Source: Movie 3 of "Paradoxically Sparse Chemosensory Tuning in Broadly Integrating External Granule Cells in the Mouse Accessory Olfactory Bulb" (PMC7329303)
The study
The authors use an ex vivo preparation from adult mice that keeps the vomeronasal organ (VNO) connected to the AOB. They deliver chemical cues to the VNO and record from genetically defined AOB cell types: mitral cells, juxtaglomerular cells and external granule cells (EGCs, a class of interneuron).

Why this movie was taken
It is the example recording for EGCs. Cort-T2A-Cre mice express the calcium sensor GCaMP6f (green, brighter when calcium rises) in Cort+ EGCs, by Cre-dependent AAV9 or, in some animals, by a cross to Ai148D; which was used here is not stated. Single-panel 2-photon view; images were acquired at 30 frames per second and the movie is said to play at 18X speed. Stimulus trials in the study were 1 s flush, 8 s stimulus, 11 s flush, in randomized order, from a panel of dilute mouse urine, fecal extract, 11 sulfated steroids and vehicle control. The first and last frames show no clock or stimulus label. Scale bar 50 µm.

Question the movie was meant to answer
Does calcium in Cort+ EGCs change during VNO stimulation, and if so in which cells, when and how often?

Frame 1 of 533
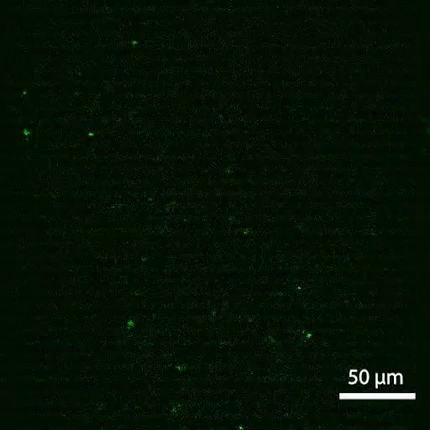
This is the mouse accessory olfactory bulb, with its nerve supply from the vomeronasal organ kept intact. Vomeronasal sensory neurons detect cues such as urinary steroids and send axons to glomeruli in the bulb, where they release glutamate onto mitral cell dendrites. From other work, mitral cells then excite external granule cells (EGCs), GABAergic interneurons lying among them, and EGCs are thought to inhibit mitral cells in return through reciprocal dendritic synapses. EGC calcium should therefore report how much mitral drive each interneuron receives, whether it causes spikes or only local dendritic calcium entry. The experiment asks whether an EGC pools input from many mitral cells and responds broadly, or needs strong, specific drive and responds rarely.

Here the Cort+ EGC population looks quiet, or nearly so: GCaMP6f is faint across a field about 280 µm wide, and only about a dozen small, scattered points stand out. Most are just a few micrometres across, smaller than a typical soma, so they may be parts of cell bodies, dendrites, or autofluorescent granules. Resting GCaMP6f is dim, so many more EGCs could be present but unseen. One frame cannot separate active cells from steadily bright ones, and no label shows whether a stimulus is on.

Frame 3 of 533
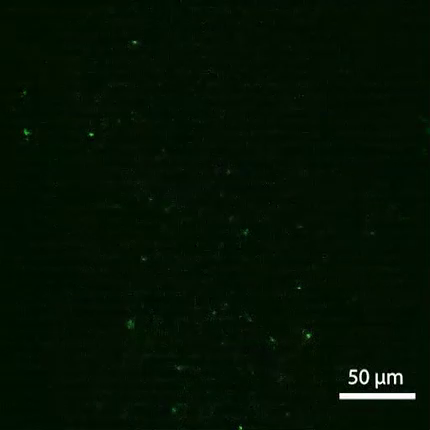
The EGC population stays quiet over this interval, with no cell showing a calcium rise that stands out from frame-to-frame flicker. The same bright points persist at the same places with nearly the same brightness. A GCaMP6f transient driven by a burst of mitral input would brighten a spot severalfold and then decay, so these points are more likely steady sources: resting sensor in somata or dendrites, sensor-filled unhealthy cells, or autofluorescent granules.

A few faint points, including one beside the bright spot near the scale bar, look slightly crisper, but the background grain drops at the same time, so this is probably video encoding settling and not calcium entry. If playback is near 30 frames per second, 18X speed makes this step only about a second of real time, much shorter than one 8 s stimulus. The silence therefore gives a baseline and says little yet about how selectively EGCs respond.

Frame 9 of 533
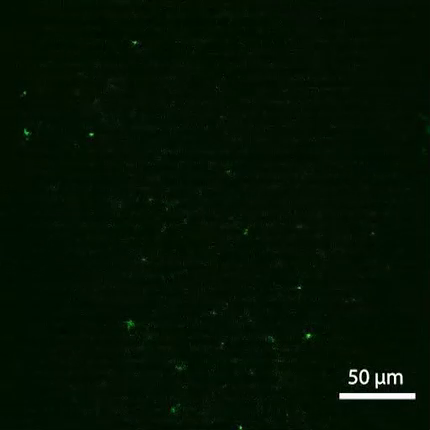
The EGC population is still close to rest, and no cell shows a clear calcium transient. The brightest points, including the one near the scale bar, hold their brightness, which strengthens the case that they are steady sources and not firing cells.

The one candidate for activity is a faint spot low in the field, left of the scale bar. It fills out from a thin streak into a slightly larger patch and stays that way over several frames. This could be a small calcium rise in a soma or dendrite receiving weak mitral input, but the gain is barely above the flicker of its neighbours, so I would not call it a response.

If playback is 30 frames per second, this interval covers about 3.6 s and a 20 s trial about 33 frames. So far there is no sign of widespread EGC recruitment, but without a stimulus label this quiet cannot be read as selectivity.

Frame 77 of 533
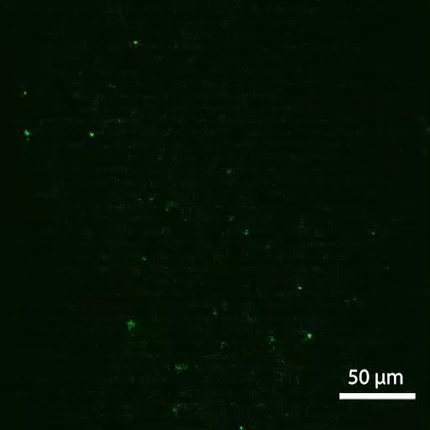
The Cort+ EGCs stay near rest through what are probably two sulfated-steroid presentations. The movie does mark stimuli after all, so the earlier quiet frames, which carried no label, were probably pre-stimulus baseline. The codes A6940 and then Q1570 look like steroid catalogue numbers, probably a sulfated androgen and a sulfated glucocorticoid. They appear about 34 frames apart, close to one 20 s trial at the assumed frame rate.

No cell clearly brightens during either label or after it clears. The faint low patch suspected earlier only flickers, which weakens the case for it as a response, and the bright points stay constant regardless of stimulus.

In other work, sulfated glucocorticoids strongly activate some vomeronasal neurons, so the silence probably reflects a lack of sufficient mitral drive to these EGCs. Subthreshold EPSPs could still occur without detectable GCaMP6f signal, and brief transients could fall between the frames examined. Two stimuli cannot establish selectivity.

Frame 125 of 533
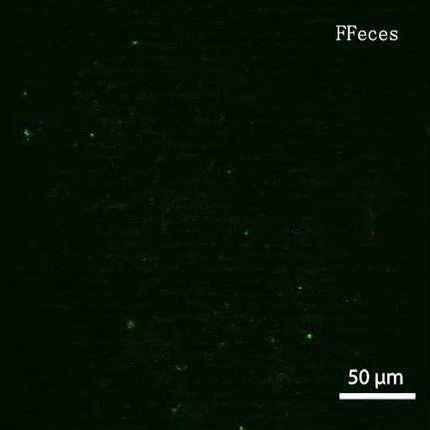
The Cort+ EGCs stay near rest through another sulfated steroid and into the start of a fecal extract trial, where the first faint sign of activity may be appearing. Q3910 is a second sulfated glucocorticoid, hydrocortisone-21-sulfate (PMC4919516). No cell brightens while it is labelled or in the flush that follows, and the soma-sized patch low in the field only flickers around its earlier level. If Q3910 activates mitral cells here, their drive to these EGCs is probably too weak to produce detectable calcium entry.

FFeces, probably female fecal extract, is the more informative test. In other work, fecal extract strongly activates AOB neurons through ligands that include bile acids (PMC4919516), so it could recruit more types of sensory neuron and converge more mitral input onto each EGC. No soma has clearly responded, but a faint upright streak beside one of the steady points brightens slightly over the last two frames. It could be an early calcium rise in a dendrite or a cell slightly out of focus, and needs to persist to count. The label appeared only about 2.4 s ago at the assumed rate, so delivery delay and synaptic summation could still postpone other responses.

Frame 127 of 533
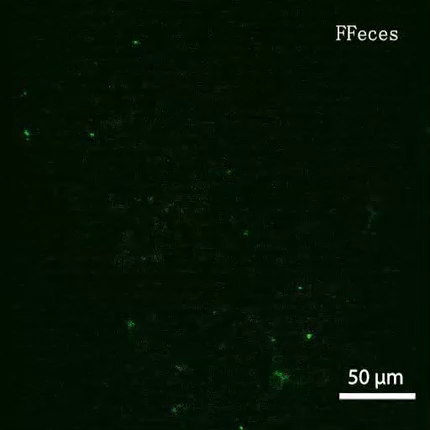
One EGC now responds clearly during the FFeces label, with fainter calcium rises elsewhere in the field. A soma just left of the scale bar, barely visible before, brightens slightly and then clearly over two successive frames, about 1.2 s at the assumed rate, into a patch roughly 10 µm across. The rise starts about 3 s after the label appears. The steady points, including its bright neighbour, hold their level and position, so tissue movement or a change of focus is unlikely.

Probably the extract has activated enough vomeronasal neurons for converging mitral input to depolarize this cell and admit calcium through NMDA receptors and voltage-gated channels. A rise that builds over more than one frame fits summed synaptic input or a burst of spikes better than a single spike, though GCaMP6f cannot separate these. A faint streak above the soma may be a dendrite.

The response is not confined to this cell. The upright streak suspected in the previous note keeps brightening, and a diffuse haze with small puncta, some 50-60 µm across and more than 100 µm from the soma, rises with it. EGCs have radial, spiny dendrites (PMC6712203), so this is probably dendritic calcium, or cells out of the focal plane. A repeat trial would be needed to exclude coincidence.

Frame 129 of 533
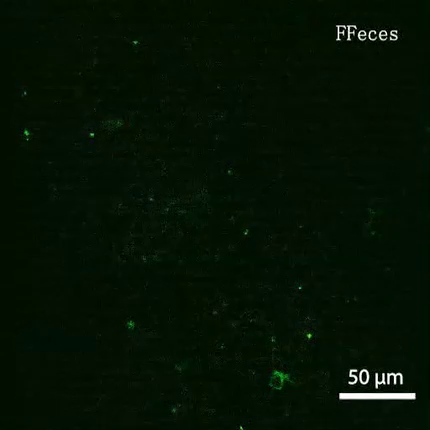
The responding EGC raises its calcium much further over about another 1.2 s of the FFeces label, by roughly half again above rest and mostly in the first frame, then levels off. Mitral drive is probably still arriving, with calcium entry at first outpacing removal. The cell now resolves into a ring about 10 µm across with a dim centre. This is the pattern expected when cytosolic GCaMP6f is excluded from the nucleus, and it identifies a soma rather than a granule and argues against a sensor-filled, unhealthy cell. Short processes leave its upper side, and a faint beaded line running up from the soma strengthens the earlier dendrite reading. Calcium there could trigger GABA release onto mitral cells, but release is not visible here.

A second EGC may be joining about 1 s behind the first: a diffuse, soma-sized patch beside a steady point, about 200 µm away, brightens over both frames. It is still weak and needs to persist to count. The upright streak and the diffuse, punctate zone between the cells also stay raised, so the extract probably excites dendrites or out-of-focus cells beyond the resolved somata. The steady points do not change.

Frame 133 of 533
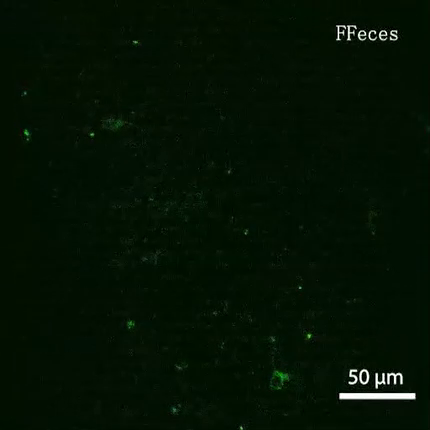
The first responding EGC now holds its calcium on a plateau, and a second EGC has joined it. Over about 2.4 s at the assumed frame rate, the first soma neither climbs further nor fades. In the paper's separate recording from a spiking EGC, GCaMP6f takes about 1.6 s to lose half its signal after firing stops, so mitral input is probably still arriving here, with entry roughly matched by extrusion. The faint line above the soma remains visible, consistent with calcium elevated in a dendrite.

The second cell's diffuse patch persists in every frame and firms into an oval about 10 µm long, with a thin process appearing on its inner side, which fits a soma and neurite better than noise. It lags the first cell by about 1.2 s and stays dimmer, perhaps from weaker or slower mitral drive, lower sensor expression, or lying partly out of focus.

The upright streak and the diffuse, punctate zone between the somata are on plateau too. Few somata are resolved, but EGC calcium is raised over a wider area than these two cells, probably in dendrites or in cells above or below the focal plane.

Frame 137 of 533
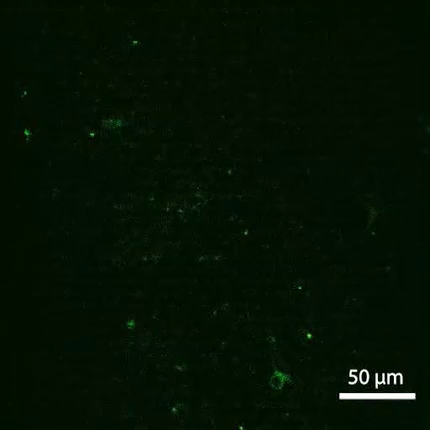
The responding EGCs keep calcium raised after the FFeces label clears, so their activity outlasts the marked stimulus. The label has been absent for the last three frames, nearly 2 s at the assumed rate, yet the first soma still shows its ring and processes, only slightly dimmer than at its peak. If calcium entry had stopped with the label, more than half the signal should be gone by now, so mitral drive probably continues. Ligand may still be reaching or washing out of the VNO, and in other work AOB mitral cells can keep firing after a brief stimulus (PMC4684409). Slow NMDA-receptor currents or persistent firing in the EGC itself could add to this.

The second cell holds its plateau, although its thin process is less distinct. The upright streak, a wedge about 14 µm long standing over a steady point, is also as bright as at any time in the trial, which makes it a third responding source: probably a dendrite or a cell partly out of focus. The diffuse zone between the cells stays raised as well. That several separate sources persist together points to continuing shared input more than to slow calcium removal in one cell.

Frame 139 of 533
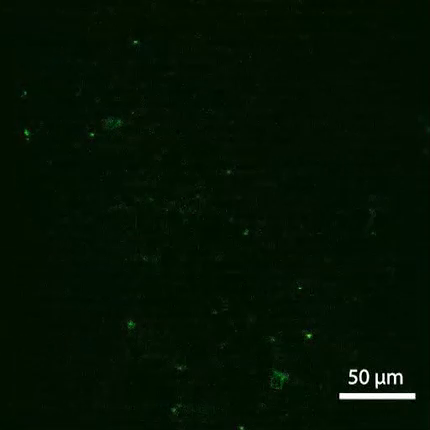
The first responding EGC now begins to decline, while the second holds its signal. About 2.4 s after the FFeces label cleared, the first soma is still well above its resting level, but its ring is dimmer and less complete, and the line above it is harder to follow. The steady points change little, so the loss is probably real. Calcium extrusion is probably starting to outpace entry as mitral drive ends.

A delivery lag could explain much of the persistence. The first cell began to brighten about 3 s after the label appeared and begins to fall about 2.4 s after it cleared, so on and off delays nearly match. The true stimulus at the VNO may simply run 2-3 s behind its label, and prolonged mitral or EGC firing is not required.

The second cell's soma-sized patch remains on its plateau. The upright wedge is fading together with the first cell, and the diffuse zone between the cells weakens too. This shared timing fits a common loss of mitral drive, with the second cell the exception.

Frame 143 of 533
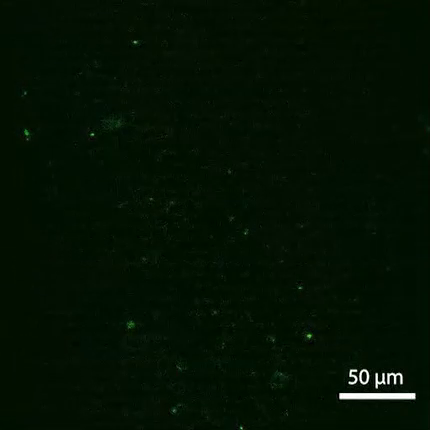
The first responding EGC is now returning toward rest, which confirms the decline suspected in the previous note. Over about 2.4 s at the assumed frame rate, its soma loses about two thirds of its remaining signal, with the clearest step at the start and then a slower fade to a faint, broken outline, while the steady point beside it holds its level. Calcium extrusion now exceeds entry, so mitral drive has probably stopped or nearly so as fecal ligands leave the VNO. In the paper's separate recording from a spiking EGC, GCaMP6f loses half its signal about 1.6 s after the last spike, and this fall is about as fast, so an abrupt end of firing is enough to explain it and no slow taper of input is needed.

The second EGC dims less and remains a diffuse, soma-sized patch. It still holds about three quarters of its peak rise, against about a fifth in the first cell, so it probably receives input for a second or two longer. The upright wedge and the diffuse zone have faded nearly into the background along with the first cell, which supports a shared source of drive. No new cell joins.

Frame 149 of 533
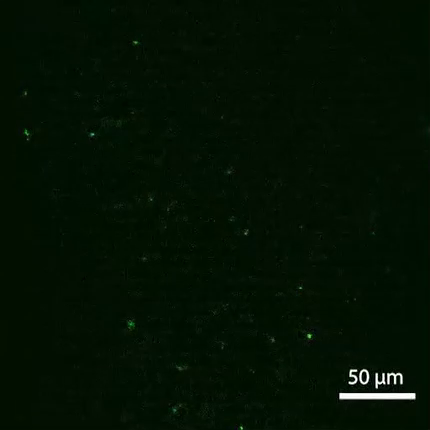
The responding EGCs come back nearly to rest during the flush, which completes a transient response to the fecal extract. The first soma's outline breaks up early in this interval and is then lost in the background. The second cell's oval also thins over about 3.6 s at the assumed frame rate, to a barely visible smear still slightly above rest. The upright wedge and the diffuse zone between the cells have faded as well. The steady points beside each cell hold their level, so focus loss is unlikely. Mitral drive has probably ended as ligand cleared from the VNO, leaving pumps and exchangers to remove residual calcium.

The first response lasted roughly 12-13 s from onset to near-baseline, longer than the assumed 8 s stimulus but short enough to finish before the next trial is due. At half height it lasted about 7 s, close to the stimulus itself, so much of the tail is calcium and sensor decay. This recovery strengthens the case that these are healthy cells and not sensor-filled, unhealthy ones. Because both somata almost vanish at rest, other silent EGCs could also be present unseen. No new cell responds.

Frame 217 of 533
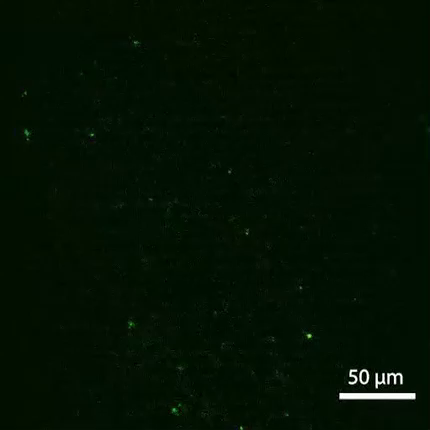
The fecal-responsive EGCs stay near rest through two further stimuli, so their earlier calcium rise has not recurred with every VNO stimulus. E1050 is probably a sulfated estrogen, and Mix probably a pool of the sulfated steroids, though its contents are not stated. No soma regains its ring or oval during either label or in the flush after Mix, and the upright wedge and the diffuse zone do not respond. The first cell shows only brief flickers of about a tenth of its fecal response, lasting 1-2 s: one straddles the E1050 onset and starts just before it, and two come late in Mix and early in its flush. They could be a few spikes or weak synaptic input, and the first looks spontaneous.

If Mix does pool steroids, combining them does not drive a sustained EGC response here. In the paper's mitral-cell recording, from another preparation, Mix excites many mitral cells, so broad mitral activity alone may not be enough; which mitral cells are active probably matters too. Earlier work detected no sulfated glucocorticoids, androgens or estrogens in female fecal extract (PMC4919516), so the fecal response probably depended on other ligands, such as bile acids. This supports selective recruitment, but only a repeat FFeces trial would test reliability.

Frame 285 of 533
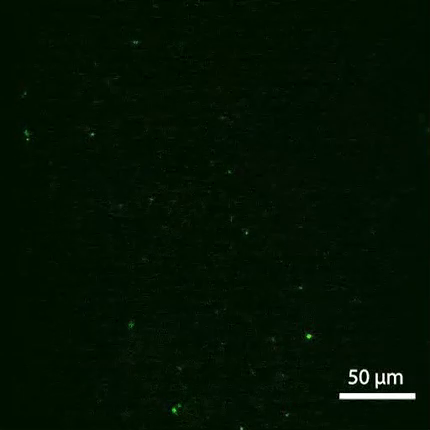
The Cort+ EGCs stay at rest through another probable sulfated estrogen, E4105, and through MeOH, presumably the methanol vehicle control. Neither fecal-responsive soma refills its outline during either label or in the flushes that follow, and no new cell appears. The steady points have slowly changed since the fecal trial, some dimming by about a third or more while one low in the field roughly doubles, so the imaged depth is probably drifting slightly. The drift is slow and ignores the labels, unlike calcium entry, but it makes silence a little less certain for cells near the edge of focus.

The vehicle trial is the useful addition. Switching fluid at the VNO, with its pressure and flow changes, does not by itself excite these cells detectably, which makes a delivery artifact a less likely cause of the fecal response. The control is incomplete, because fecal extract was made in water in this lab's earlier work (PMC4919516) and so may not share the methanol solvent.

E4105 may still activate some mitral cells, with drive too weak or too narrow to bring an EGC to detectable calcium entry. A response as long as the fecal one is absent, but a very brief one could be missed.

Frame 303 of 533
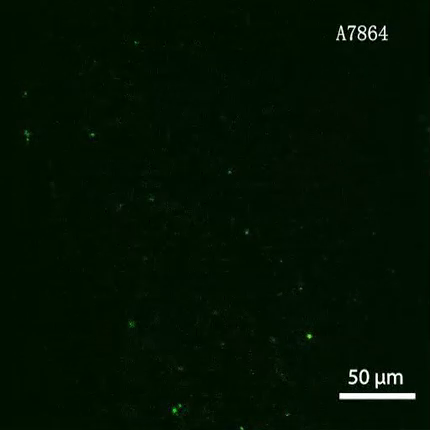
The Cort+ EGCs stay at rest as another stimulus begins, A7864, probably a sulfated androgen like A6940. The label has been on for about 11 frames, or 6-7 s at the assumed rate, and neither fecal-responsive soma regains its ring or oval. The first cell brightens slightly in a single frame about 3 s into the label and is back at rest in the next, too brief and weak to count as a response. Small patches between the steady points low in the field come and go both before and during the label, so they are flicker and not calcium entry.

The timing makes this silence informative: the first fecal-responsive cell began to brighten about five frames after its label appeared, so a response with the same delay should already show. A slower or later one remains possible until the flush ends. If A7864 is exciting mitral cells here, their input probably remains too narrow or too weak to raise EGC calcium for more than a moment. So far the pattern still fits sparse EGC recruitment, with fecal extract the only clearly effective stimulus seen, though it has been seen to work only once.

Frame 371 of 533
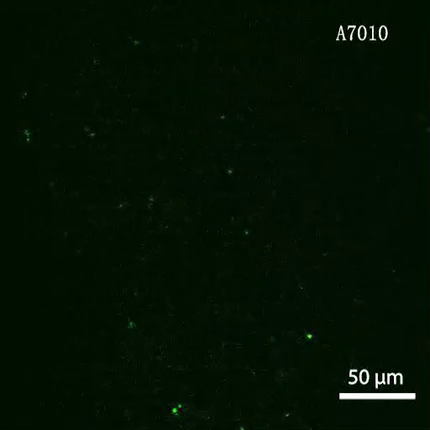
The Cort+ EGCs remain at rest through the flush after A7864, all of E0893 (probably another sulfated estrogen) and the first seconds of A7010 (probably a sulfated androgen). That settles the question left open for A7864: no late, sustained response appears as it washes out. A7010 has probably been on for 5-6 s at the assumed rate, past the delay of the first fecal response, though a slower rise is still possible.

A faint, broken patch near the first fecal-responsive cell shows during E0893, fades in the flush and returns before A7010, so it is probably resting fluorescence in the noise and not stimulus-driven calcium entry.

Across the steroids tested so far, any mitral activity has probably been too weak or too narrow to raise EGC calcium detectably. This adds to the case for sparse recruitment, but brief events could be missed and fecal extract has not yet been repeated.

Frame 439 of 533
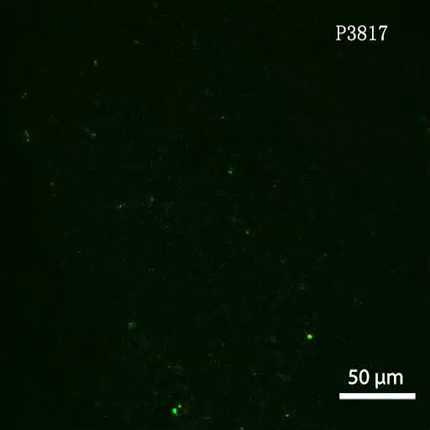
The Cort+ EGCs remain at rest as A7010 washes out, through P3865 and into the P3817 trial. The remaining question about A7010 is now answered: no slow, sustained response appears during its flush. The P codes probably denote sulfated pregnanes, a third or fourth steroid class in this panel. Neither fecal-responsive soma regains its outline, and faint patches between the steady points vary only as flicker. A soft, soma-sized patch low in the field, opposite the scale bar, persists with or without a label, so it probably reports resting sensor in a cell body.

In other work, sulfated pregnanes excite vomeronasal neurons and AOB mitral cells, so some mitral input may well be reaching these EGCs without producing detectable calcium entry. That fits a need for stronger or more convergent drive. P3817 appeared less than about 7 s ago at the assumed rate, so a delayed response is still possible, and responses lasting only a few seconds could be missed.

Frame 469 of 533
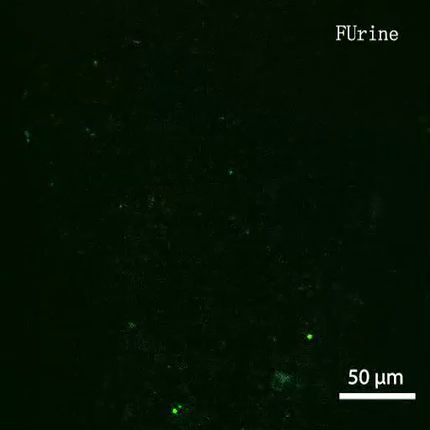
An EGC now brightens during FUrine, probably female mouse urine, the first clear response since fecal extract. A soma-sized patch about 10 µm across appears just left of the scale bar, within about 2 µm of where the first fecal-responsive cell lay, so it is almost certainly the same neuron. Its calcium starts to rise 2-3 s after the label appears, similar to the fecal delay. Its steady neighbour is little changed, which argues against a focus shift.

The upright streak above the scale bar, which brightened with fecal extract, brightens again now and slightly ahead of the soma. The diffuse zone between the cells also rises faintly. The second fecal-responsive cell shows at most a trace so far. Several sources that answered feces therefore answer urine too, though more weakly.

Urine, like feces, is a natural blend that probably activates many vomeronasal neuron types, letting mitral inputs converge until the EGC admits calcium. In other work, fecal ligands are largely distinct from urinary ones (PMC4919516), so one EGC answering both may pool input from differently tuned mitral cells, though some shared ligand remains possible. This weakens my emphasis on fecal-specific bile acids. P3817 washed out without any late response.

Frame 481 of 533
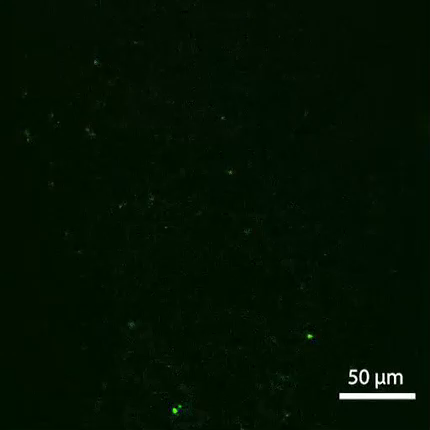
The EGCs' urine response is ending: calcium stays raised for several frames, then falls almost to rest just after FUrine clears. The first soma peaks early, drops to a little over half its peak and holds there as a ragged patch until about a frame after the label disappears, then is only a thin trace within another 1-2 s. Its steady neighbour is little changed, so mitral drive has probably ended, letting calcium extrusion win. The early drop to a lower plateau may reflect adaptation or inhibition within the bulb.

At the assumed frame rate the response lasts roughly 8 s. It peaks at a little over half the fecal response and falls about 1 s after its label, whereas the fecal response fell 2-3 s after. Since the same delivery line should impose a similar lag, lag may not explain all of the fecal persistence. Feces probably gave stronger or longer-lasting drive, perhaps through ligands that wash out slowly.

The second fecal-responsive cell does join, but only weakly: a faint rise at its place lasts through most of the label, at about 15% of its fecal size. The upright streak reaches about 60% of its fecal size and the diffuse zone about a third or so, and all fade together. Urine thus probably recruits the same group less strongly, not a different one.

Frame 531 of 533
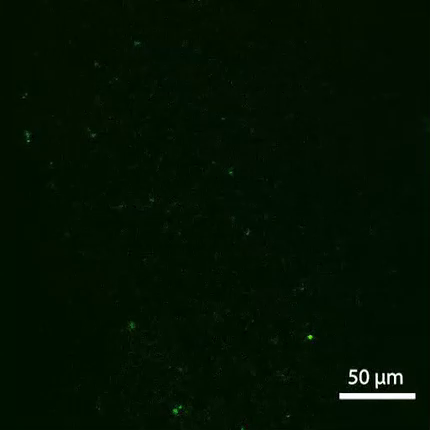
The Cort+ EGCs stay at rest through P8168, probably a third sulfated pregnane, and the flush after it. Neither fecal-responsive soma regains its outline, and the upright streak and diffuse zone stay dark. Several faint points change abruptly in the last few frames, long after the label, some brightening while one low in the field dims. Opposite changes at once fit a small tissue shift and not calcium entry.

P8168 is the eleventh coded stimulus, matching the panel's 11 sulfated steroids, so the movie probably shows one pass through the whole set. None gave a sustained rise in EGC calcium, nor did Mix or MeOH. One soma responded clearly to FFeces and FUrine, a second strongly to FFeces and barely to FUrine, and an upright streak and a diffuse, dendrite-like zone followed both blends. In the paper's mitral-cell recording, from another preparation, Mix and several single steroids do excite mitral cells. EGC silence therefore probably does not mean that these stimuli fail to reach the bulb; it fits EGCs that need strong or particular combinations of mitral input, met here only by natural blends.

Because each stimulus appears once, reliability is untested and chance activity is not excluded. Weak subthreshold input and silent unseen cells also remain possible.

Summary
Cort+ EGCs are probably excited by AOB mitral cells, which relay input from vomeronasal sensory neurons. In other work, EGCs are GABAergic and are thought to inhibit mitral cells in return. Here GCaMP6f reports EGC calcium, not that inhibition. Times assume one frame is about 0.6 s, which agrees with labels 34 frames apart for 20 s trials.

The population is mostly silent. FFeces is labelled from frame 121. A faint upright streak brightens by frame 125, one soma from frame 126 (about 76 s), and a second soma from frame 128. A diffuse, punctate zone 50-60 µm across, probably dendrites or out-of-focus cells, rises with them. The first soma becomes a ring with a dark nucleus and plateaus; all outlast the label by 2-3 s or more and are near rest by about frame 150 (90 s). FUrine, labelled from frame 464, raises calcium in the same first soma from frame 468 (281 s), in the streak, and faintly in the zone and second soma, ending by about frame 482 (289 s). No sustained rise accompanies the eleven coded stimuli (probably the sulfated steroids), Mix, or the presumed MeOH vehicle. This suggests that EGCs need strong or particular combinations of mitral drive.

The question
Yes, calcium rises in Cort+ EGCs during VNO stimulation, but in few cells and with only two of 15 stimuli. Both are natural blends, and responses start 2-4 s after the label. FFeces drives two somata, the streak and the diffuse zone; FUrine drives the first soma at a little over half its fecal size, the streak at about 60%, and the second soma at about 15%. The first soma also shows a few 1-2 s flickers, about a tenth of its fecal response, around E1050 and Mix and briefly in A7864; one starts before its label, so they are not clear responses.

The movie answers only partly. Each stimulus appears once, silent cells are nearly invisible, slow drift in focus dims some sources, and chance activity is not excluded. It does not show mitral cells. In the paper's mitral-cell recording, from another preparation with the same stimulus labels, Mix and several single steroids excite mitral cells while MeOH hardly does. EGC silence to them is therefore probably not a failure of delivery or of the stimuli.

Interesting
1. Mix excites many mitral cells in that other preparation, yet gives no sustained EGC response here. Total mitral activity may matter less than which mitral cells contact each EGC. Moderate to low confidence, since the animals differ. Test by imaging mitral cells and EGCs together, with Mix at graded strength.

2. The two fecal-responsive somata differ: the second starts about 1.2 s later and still holds three quarters of its peak at frame 143, when the first keeps a fifth. It may receive later or longer mitral input. Sure of the difference in this trial, unsure of its cause. Test with repeated trials and paired EGC-mitral recording.

3. The fecal response falls 2-3 s after its label, the urine response about 1 s after. The fecal on and off delays nearly match, so delivery lag explains much of it, but slowly clearing ligands or persistent mitral firing could add the rest. Low to moderate confidence, from one trial each. Test by tracking dye washout and imaging VNO neurons.

4. The streak and diffuse zone follow both blends and no steroid. They imply that more EGCs, or more of their dendrites, respond than the resolved somata show. Sure that they respond, unsure what they are; test with volumetric imaging and a structural marker.

